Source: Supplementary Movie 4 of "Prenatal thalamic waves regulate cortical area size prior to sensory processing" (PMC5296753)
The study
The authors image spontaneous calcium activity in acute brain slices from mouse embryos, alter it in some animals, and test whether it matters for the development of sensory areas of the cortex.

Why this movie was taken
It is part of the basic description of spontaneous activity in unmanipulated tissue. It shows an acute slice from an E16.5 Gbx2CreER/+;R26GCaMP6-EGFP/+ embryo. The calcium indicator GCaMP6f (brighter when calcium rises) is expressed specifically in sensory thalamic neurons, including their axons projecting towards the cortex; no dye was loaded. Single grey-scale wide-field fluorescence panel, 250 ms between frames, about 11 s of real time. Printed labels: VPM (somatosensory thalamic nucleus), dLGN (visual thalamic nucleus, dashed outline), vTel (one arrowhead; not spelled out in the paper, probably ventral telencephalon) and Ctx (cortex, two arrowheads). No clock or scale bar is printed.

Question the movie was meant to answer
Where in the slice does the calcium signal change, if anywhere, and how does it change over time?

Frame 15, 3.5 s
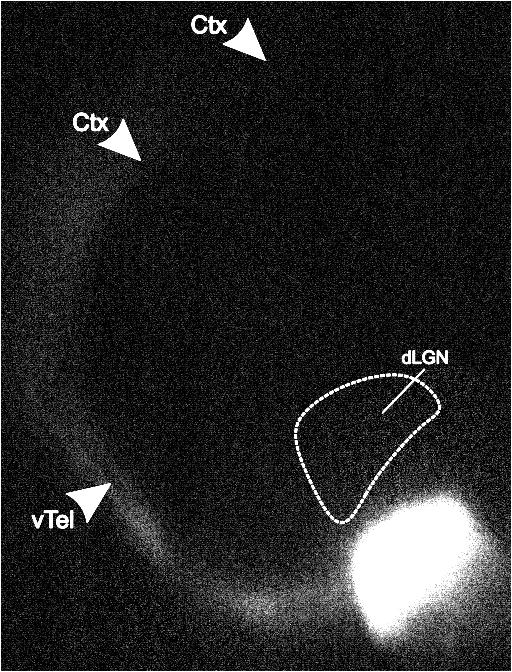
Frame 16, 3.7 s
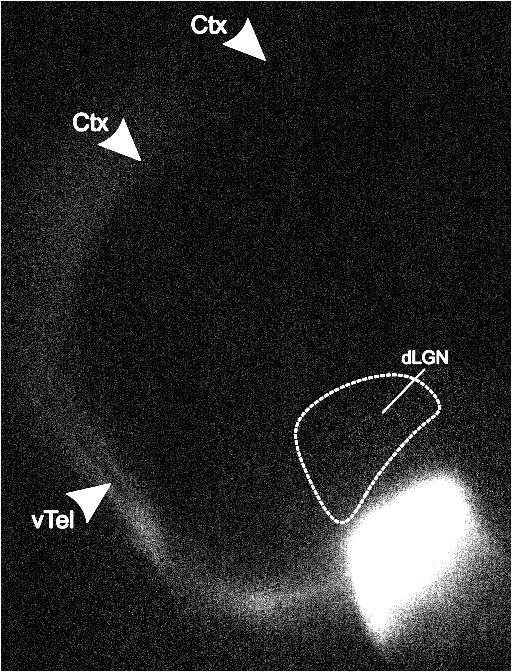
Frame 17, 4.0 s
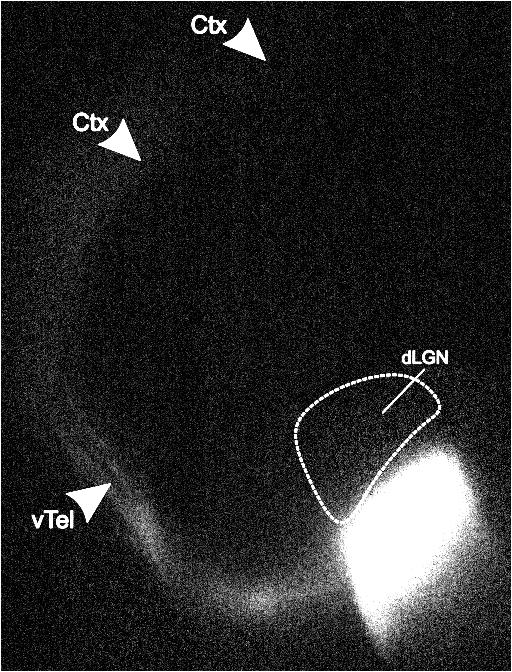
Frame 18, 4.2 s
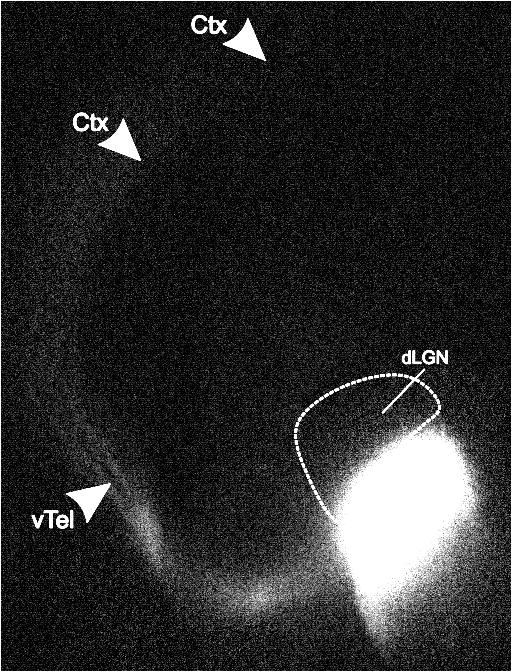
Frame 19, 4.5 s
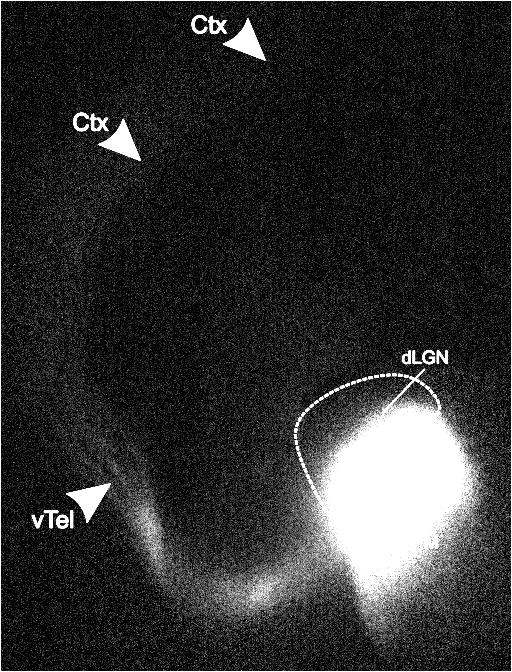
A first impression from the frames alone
The active axon route changes at both ends of the bundle as the wave passes from VPM to dLGN. Seen: at about 3.5 s the limb nearest the thalamus runs nearly horizontally into the VPM patch, and the active route at vTel lies on the outer side. By 4.8 to 5.2 s the proximal limb slopes up toward the dLGN, the bend is deeper, and separate strands on the inner side of vTel carry the signal. The proximal change is extra evidence, beyond the strand shift at vTel, that a second set of axons joins. Inference: VPM and dLGN axons are segregated within the bundle and carry one wave to cortex in succession, so a single event could time-stamp two sensory channels. The growing dLGN glow could bias the apparent slope near the nucleus, but it would not easily move the strands at vTel.

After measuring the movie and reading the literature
Touch and vision axons light up in turn
In one recorded calcium wave crossing the embryonic mouse thalamus from the touch to the visual nucleus, different strands of the axon bundle to the cortex light up one after another, as the authors already plotted at one point; in this one slice the early and late routes also seem to swap sides twice, which they do not mention.

This rests on one wave in one slice. No tracing, silencing or second wave with visible fibres is available; in none of the five other movies can a fibre bundle be seen. Axon identity is therefore inferred from timing.

In this E16.5 slice a spontaneous calcium wave starts in the somatosensory VPM and crosses into the visual dLGN. The reader saw the active path in the axon bundle change during that passage. That is confirmed. At vTel three fixed strands become active in turn from outer to inner side, so the tissue is not moving; half-maximum onsets are frames 13.6, 14.6 and 18.6. At the exit the active ridge moves about 31 px dorsally and stays there. Glow from the saturated nucleus is 8-10 grey levels where the late ridge is 89.

The bend also becomes deeper. The late route lies inside the U at the exit, outside at the bend and inside at vTel. Five centres and three estimators gave these signs in 15 of 15 analyses. Yet the size varies with method, the early bend signal is dim and broad, and the inner bend is not empty later. Late activity adds an outer strand; whether axons truly cross needs depth imaging.

The best explanation is that axons hold ordered positions and fire when the wave reaches their cell bodies. The inner vTel onset is close to most dLGN sites (17.4-19.3) and later than VPM sites (5.1-14.4), but the border site rises at 15.1. Two results count against a clean VPM/dLGN split. Timing across the bundle is graded. The inner strands also decay with the border sites, at frames 24-26, rather than with the dLGN, at 30-32. Clipping of the thalamic signal could cause that mismatch. Figure 2f, with unclipped traces, supports the dLGN pairing. Successive arrival in cortex is visible but faint, and its use as two time-stamped channels is untested.

The core is in the source paper: Figure 2f pairs outer and inner vTel strands with VPM and dLGN and shows them peaking in order; Figure 2g colour-codes the delay. Supplementary Figures 4 and 7 do not show activity in the bundle. Segregation of visual and somatosensory axons into halves of the bundle was described by dye tracing in PMC7327999. What is left as new is the exit and bend geometry with its apparent double side swap. Two-colour tracing from both nuclei, reconstructed in depth at the turn, would settle it.

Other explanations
Continuous positional map rather than two modality cables (about 0.5, within the main explanation): for, graded onsets 13.4-18.9 across vTel; against, separate strands. SVD (758, 227, then 68 against 32 for noise in fewer frames) does not decide, as a smooth sweep can look the same.
Late strands are border/dorsal VPM axons, not dLGN (0.3): for, the offset match and upper VPM still decaying at frames 25-29; against, onset at 18.4-18.9 is 3-4 frames after border onset at 14.4-15.1 and Fig. 2f timing.
Slower conduction or recruitment in strands of the same origin (0.07): would need differences above 1 s that match the nuclear order by chance; not excluded by a direct test.
Growing dLGN glow (0.03 for the whole effect): contaminates near the nucleus; cannot make narrow strands at vTel or move the bend ridge away from the thalamus.
Tissue movement or focus (0.02): strands fixed.
Side swap as projection, out-of-focus blur or a cut-away part of the early bundle (0.4): early bend signal is dim and broad.

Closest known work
Nearest: PMC5296753 (source, opened): same wave and the same two vTel strands plotted. Left as new: exit and bend geometry only.
PMC7327999 (opened in passages): E15.5 DiI/DiA; bundle ordered and segregated into rostral/somatosensory and caudal/visual halves at exit from prethalamus and entry to vTel (arrows in Pax6 mutant panels). Same: spatial segregation. Differs: static, no activity; no side swap in the passages read; its figures were not viewed.
PMC2584572 (opened in passages): Netrin-1 sorts thalamic axons in vTel; anatomy only.
PMC2672616, PMC5402653 (opened in passages): dLGN axons are selectively misrouted in vTel in Sema6A or Plexin mutants.
PMC3297629, PMC3024922 (opened in passages): ordered passage through the subpallium; bundle fans out into fascicles.

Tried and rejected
Replication or reversal in 5 other movies: no fibres. Glow as cause: too small beyond about 60 px; x=325 dropped. Thalamic peak times: clipped; crossings used instead, and these are biased too. Clip-independent offset test for dLGN against border VPM: inconclusive, nominally nearer the border. Two discrete cables: not established. Side swap as an artefact of the chosen centre or estimator: rejected, 15 of 15 keep the signs. Searches for published twisting or order reversal: no match in titles and abstracts.

